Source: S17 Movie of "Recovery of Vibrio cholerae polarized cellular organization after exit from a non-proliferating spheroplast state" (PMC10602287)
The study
V. cholerae, normally a curved rod, turns into non-proliferating, wall-deficient spherical cells (spheroplasts) when incubated with L-arabinose. The authors wash the L-arabinose away, place the spheroplasts on agarose pads of M9 minimal medium and film single cells, testing which cell-wall synthesis machineries matter for what the cells do next.

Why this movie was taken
It is one of a set in which one machinery at a time is inhibited. Here the pad contains 10 µg/ml mecillinam, which inactivates PBP2, the peptidoglycan synthase of the MreB-associated Rod-complex that serves elongation in normal rods. Cells are an N16961 derivative (strain EPV50) at 30°C. One panel, bright field only, with no fluorescent marker; according to the methods, each image is reconstructed from a stack of 32 bright-field images covering 1.6 µm below and above focus. One frame every 5 min; 299 frames in the file. No clock or scale bar is visible in the frames seen.

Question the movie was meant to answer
With PBP2 inhibited, what happens to the size, shape and contents of a spheroplast after L-arabinose removal, and when?

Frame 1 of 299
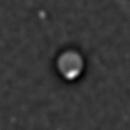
The subject is a single *Vibrio cholerae* spheroplast, a cell living without its normal shape-bearing wall. In a growing rod, a peptidoglycan mesh between the inner and outer membranes resists turgor. The Rod complex, in which MreB guides PBP2 and its partners, inserts new material along the side wall to elongate the cell, while divisome and class A synthases build septa and fill or repair the mesh. L-arabinose has disrupted this organisation, and washing it away should let the cell start rebuilding. Mecillinam blocks PBP2's transpeptidase activity, so the experiment asks how far the cell can get without Rod-complex crosslinking, and whether other synthases can restore shape or only permit growth.

At the start the cell is intact but has no rod axis: its outline is nearly round, as expected when envelope tension is not channelled by an organised wall. Its evenly grey body is probably cytoplasm, because in companion spheroplasts with labelled compartments the cytoplasmic marker fills this kind of body. A compact, strongly contrasting cap sits against one side and is probably a dense inclusion. On the opposite side the dark margin is slightly wider than beside the cap, so a thin crescent of periplasm may lie there; in antibiotic-induced *V. cholerae* spheres too, the periplasm condenses into one compartment that pushes the cytoplasm aside (PMC4401780). Without markers these identities stay inferred, and one frame cannot show whether the cell is growing or even alive.

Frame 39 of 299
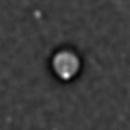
Roughly 3 h 10 min into the movie, the spheroplast has remained intact but has hardly expanded: its cytoplasm covers about the same area as at the start, so it is still in a lag without clear growth or elongation. Regrowth probably first requires clearing L-arabinose metabolites and rebuilding precursor supply, so this pause cannot yet be attributed to PBP2 inhibition.

Its contents have slowly reorganised. The strongly contrasting cap has contracted from a broad wedge to a compact spot at the same edge, while the main body has gained contrast and become patchier. The body is probably cytoplasm becoming denser or redistributing, and the spot a dense inclusion that has compacted or turned. A periplasmic pocket is an unlikely reading of the spot, because in a companion spheroplast carrying a periplasmic marker a similar spot lay away from the periplasm. The margin opposite the spot remains wider, as it would over a thin periplasmic crescent. The cell tapers slightly toward the spot, perhaps a local envelope deformation, but no rod axis has formed.

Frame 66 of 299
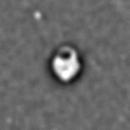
The spheroplast's cytoplasm is engulfing a pocket of periplasm. By about 3 h 55 min the side opposite the dense spot had flattened; by 4 h 40 min it was concave, and within 20 min it had become a deep pocket between two advancing arms. One arm then shortened at about 5 h 5 min, while the other lengthened into a thin arc that now, at 5 h 25 min, nearly closes over the pocket. The outer boundary stays rounded and barely larger, so the inner membrane is probably being reshaped inside an outer membrane that keeps its place. In companion spheroplasts without drug, the cytoplasm closes in the same way around a pocket filled with a periplasmic marker, and an A22-treated cell, with MreB inhibited, forms one too. The engulfment therefore does not depend on active PBP2 or an intact Rod complex, and is not a peculiarity of mecillinam.

The cytoplasm has gained contrast while covering slightly less area during the folding, consistent with some water loss, biosynthesis or local thickening. The spot moved inward before blending into the cytoplasm, and its contrast is opposite to the pocket's, which fits a dense, mobile inclusion. The angular cytoplasm is not a rod.

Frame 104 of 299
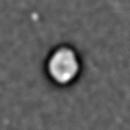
The spheroplast has refilled its engulfed pocket and begun to grow. The pocket was still deep at about 5 h 55 min, shrank by 6 h 30 min, was a shallow, faint remnant at 7 h and had essentially gone by 8 h 35 min. The inner membrane has probably come back against the outer membrane as cytoplasmic volume rose; in an untreated companion cell with a periplasmic marker, the engulfed pocket likewise shrinks away instead of lasting as a vacuole. Rotation is a weaker explanation, because the side shoulder and tapered end stayed in place.

Cytoplasm area rises by about a third over this interval. The area inside the outer boundary rises too, by roughly a quarter, so the lag has ended: the cell is adding envelope as well as refilling what it had. The cytoplasm loses only a little contrast as it spreads, so biosynthesis probably accompanies any water uptake. The dense spot is distinct again near the tapered end, supporting a persistent inclusion, while a fainter central region of unknown identity has appeared. No rod axis has emerged, as expected without PBP2, though slow recovery alone could explain this.

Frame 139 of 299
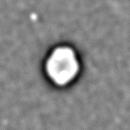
The spheroplast is now growing steadily, in width and length alike. Between about 8 h 35 min and 11 h 30 min its body gains roughly a tenth in both, with no new axis; cytoplasm area rises by a little over a fifth, a pace that would double it in about 10 h. The outer boundary expands too, so envelope is being added. Expansion without elongation is expected when PBP2 cannot crosslink side-wall material, and steady growth makes a cell merely starved of precursors a weaker explanation.

The envelope is not behaving like a freely fluid membrane under uniform tension. The tapered end and side shoulder persist, while the opposite end broadens and gains a second shoulder. Patches of residual or newly made peptidoglycan, perhaps from class A synthases, could stiffen it unevenly.

The dense inclusion stays near the tapered end through about 11 h. The paler centre persists, possibly nucleoid or a small vacuole. The final jump in contrast also affects the background, so it does not show sudden cytoplasmic densification.

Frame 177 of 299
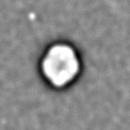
The spheroplast keeps growing steadily in all directions, without making a rod. Between 11 h 30 min and 14 h 40 min its body gains roughly a tenth in width and slightly less in length, so its proportions barely change. The outer boundary expands with it, strengthening the case for real envelope growth. The pace is about that of the previous three hours, or slightly slower, so growth is being sustained and prolonged starvation is a weak explanation for the missing axis. It fits cell growth without PBP2-dependent side-wall synthesis, though one cell cannot prove that cause.

The envelope yields unevenly: the blunt end broadens into a lobe set off by shallow waists, and the tapered end keeps its point, with its flank turning slightly concave. Patchy peptidoglycan, probably residual or made by class A synthases, could hold back some regions while others bulge. The waists do not deepen into a septum, so there is no evidence of division.

The dense inclusion is clear near the tapered end at 12 h. The paler centre persists without steadily expanding, so it does not behave like a growing vacuole.

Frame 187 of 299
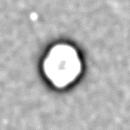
The spheroplast is still growing slowly and without a preferred direction. At 15 h 15 min, when overall image contrast is close to that at 14 h 40 min, the body is about 3% wider and about 3% longer, and the outer boundary has expanded with it. This continues the earlier pace: the cell is adding envelope without directing it along an axis. It fits PBP2 inhibition, in which metabolism and membrane synthesis can continue while Rod-complex crosslinking of side wall is blocked.

The blunt lobe, its shallow waists and the tapered end all persist. A freely fluid membrane would tend to round up, so residual or newly made peptidoglycan probably still restrains parts of the envelope. The waists do not deepen, so division still has no support.

The paler centre looks smaller at 15 h 30 min than at 15 h 15 min, but its extent rises and falls with image brightness from frame to frame, so neither nucleoid compaction nor vacuole loss can be inferred.

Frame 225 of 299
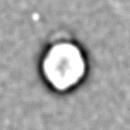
The spheroplast's envelope is blebbing at the blunt end, where the periplasmic pocket had lain, while the main body keeps growing. No bleb is visible at 16 h 35 min. A small bud breaks through the outer boundary at about 16 h 50 min, is distinct by 17 h 5 min, then widens into a low dome by 18 h 40 min, spanning roughly half the body's width. Its low contrast suggests dilute contents, and the cytoplasm keeps a smooth edge beneath it, so this is probably outer membrane lifting away over periplasm. In untreated companion cells, similar faint blebs carry the periplasmic marker and no cytoplasmic one. Outer membrane may be outpacing the layers below, as in some other enlarging spheroplasts (PMC7264237), or its attachment to patchy peptidoglycan may have failed locally. A cytoplasmic leak is less likely because the body neither shrinks nor visibly empties.

The body gains about a tenth in width and nearly as much in length, so growth remains without an axis, as expected without PBP2-dependent elongation. The waists become shallower, further weakening any case for division. The paler centre still varies with image brightness, so its changes are uninterpretable. Because such blebs also form without drug, the bleb need not be an effect of mecillinam.

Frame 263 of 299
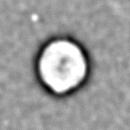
The spheroplast loses its bleb abruptly without collapsing, then keeps enlarging without making a rod. The low dome is intact at 19 h 25 min and gone one frame later, at 19 h 30 min, leaving a continuous boundary over the blunt end. The cytoplasm bulges slightly further there but does not fill the bleb's former space. Loss within 5 min, after more than 2 h of slow widening, suggests that the outer membrane burst and resealed or the bleb pinched off and left; slow retraction is less likely. Since the body does not shrink, the inner membrane evidently held, supporting the earlier reading of a periplasmic bleb.

From 18 h 40 min to 21 h 50 min the body gains a little over a tenth in both width and length, so growth without an axis continues, which still fits PBP2 inhibition. The blunt end's shoulders and waists smooth out, yet the tapered tip persists between slightly concave flanks, perhaps held by a stiff patch of peptidoglycan. No septum forms. The paler centre spreads and becomes patchy, but this could be nucleoid, small vacuoles or the optics of a thicker cell.

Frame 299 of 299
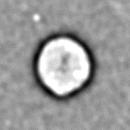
The spheroplast ends nearly 25 h of filming intact and still growing, but it has neither rebuilt a rod nor divided. Over the last 3 h its body gains slightly more than a tenth in width and about a tenth in length, with the outer boundary keeping pace. Biosynthesis and envelope addition evidently continue without PBP2. The missing axis fits loss of Rod-complex crosslinking, though only untreated cells could show that mecillinam causes it. The tapered tip persists but is blunter, as if its probable stiff patch is yielding or being diluted by new envelope.

A compact dense granule becomes distinct beside the paler centre by 22 h 20 min, then shifts position and reaches the cell's side by 23 h 50 min. It is probably a mobile inclusion, perhaps stored polyphosphate or glycogen, and may be the earlier one. The paler region spreads around a core that barely enlarges, so thinning cytoplasm or a thicker cell's optics explains it better than one swelling vacuole.

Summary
In a growing *V. cholerae* rod, the MreB-guided Rod complex uses PBP2 to crosslink new side wall along an axis, so that turgor lengthens the cell. This spheroplast had to recover with PBP2 inhibited. It stayed nearly round and barely grew for about 3 h. Its cytoplasm then folded around one side, leaving a deep pocket by about 5 h and an almost enclosed one at 5 h 25 min. The pocket is probably engulfed periplasm, and it had refilled by about 8 h 35 min. Growth of body and outer boundary began while the pocket refilled, from roughly 6 h, and continued at a fairly steady pace, doubling the body's area about every 10 h. Lobes, shallow waists and a tapered tip suggest that patches of peptidoglycan restrained the envelope unevenly. A bleb, probably outer membrane, budded at the blunt end at about 16 h 50 min and vanished between 19 h 25 min and 19 h 30 min without collapse. At 24 h 50 min the cell was intact, roughly twice its starting width and length, and blunter, with no rod axis or septum.

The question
The movie answers this largely for one cell. After a lag and a transient pocket, its body roughly doubled in width and length and quadrupled in area, while its length-to-width ratio stayed near 1.1–1.2 (frames 1, 177, 225, 299). It became lobed, then rounder, and never formed a rod or divided. Its cytoplasm engulfed a pocket (frame 66), refilled it, and later held a patchy paler centre and a dense granule (frame 299); no steadily swelling vacuole appeared. The set's other movies help with cause. Two untreated spheroplasts, of fluorescently labelled strains, put out lobes by about 5 h and branches or rods by about 6–7 h, and normal rods of this strain swell into spheres on the same mecillinam dose. The missing axis is therefore probably the drug's effect, whereas the pocket and bleb are not specific to it, because untreated cells show both. The rods swelled several times faster on mecillinam than this spheroplast grew, so its slow pace is probably not due to PBP2 loss alone. This movie cannot identify the contents without markers. The cell was still enlarging at the end, so its final fate is unknown.

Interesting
1. Engulfment of the pocket came before sustained growth and did not need PBP2. Untreated cells and an A22-treated one do it too, though the A22 cell kept its pocket for many hours. It could mean that the inner membrane expands or is pulled around periplasm before the cytoplasm regains volume. I am fairly sure of the compartment, by comparison with labelled cells, but not of the force. Periplasmic and cytoplasmic fluorescent proteins in mecillinam-treated cells, with an osmotic-shift control, would test it.

2. The tapered tip persisted throughout, near the initial dense spot. It may be a stiff peptidoglycan remnant, perhaps an old pole. Its persistence is clear; its cause is a guess. Fluorescent D-amino acid pulse-chase and the polar marker HubP would test this, as would locally digesting the wall.

3. The bleb grew for over 2 h at the end where the pocket had been, then vanished within 5 min while the body kept growing. The outer membrane may have outpaced or detached from the layers below, then burst and resealed or pinched off. I am fairly sure it was periplasmic, because untreated cells make blebs that hold the periplasmic marker. Two-colour membrane labelling at shorter intervals, comparing strains with altered outer-membrane tethering (Pal or Lpp), would distinguish these.

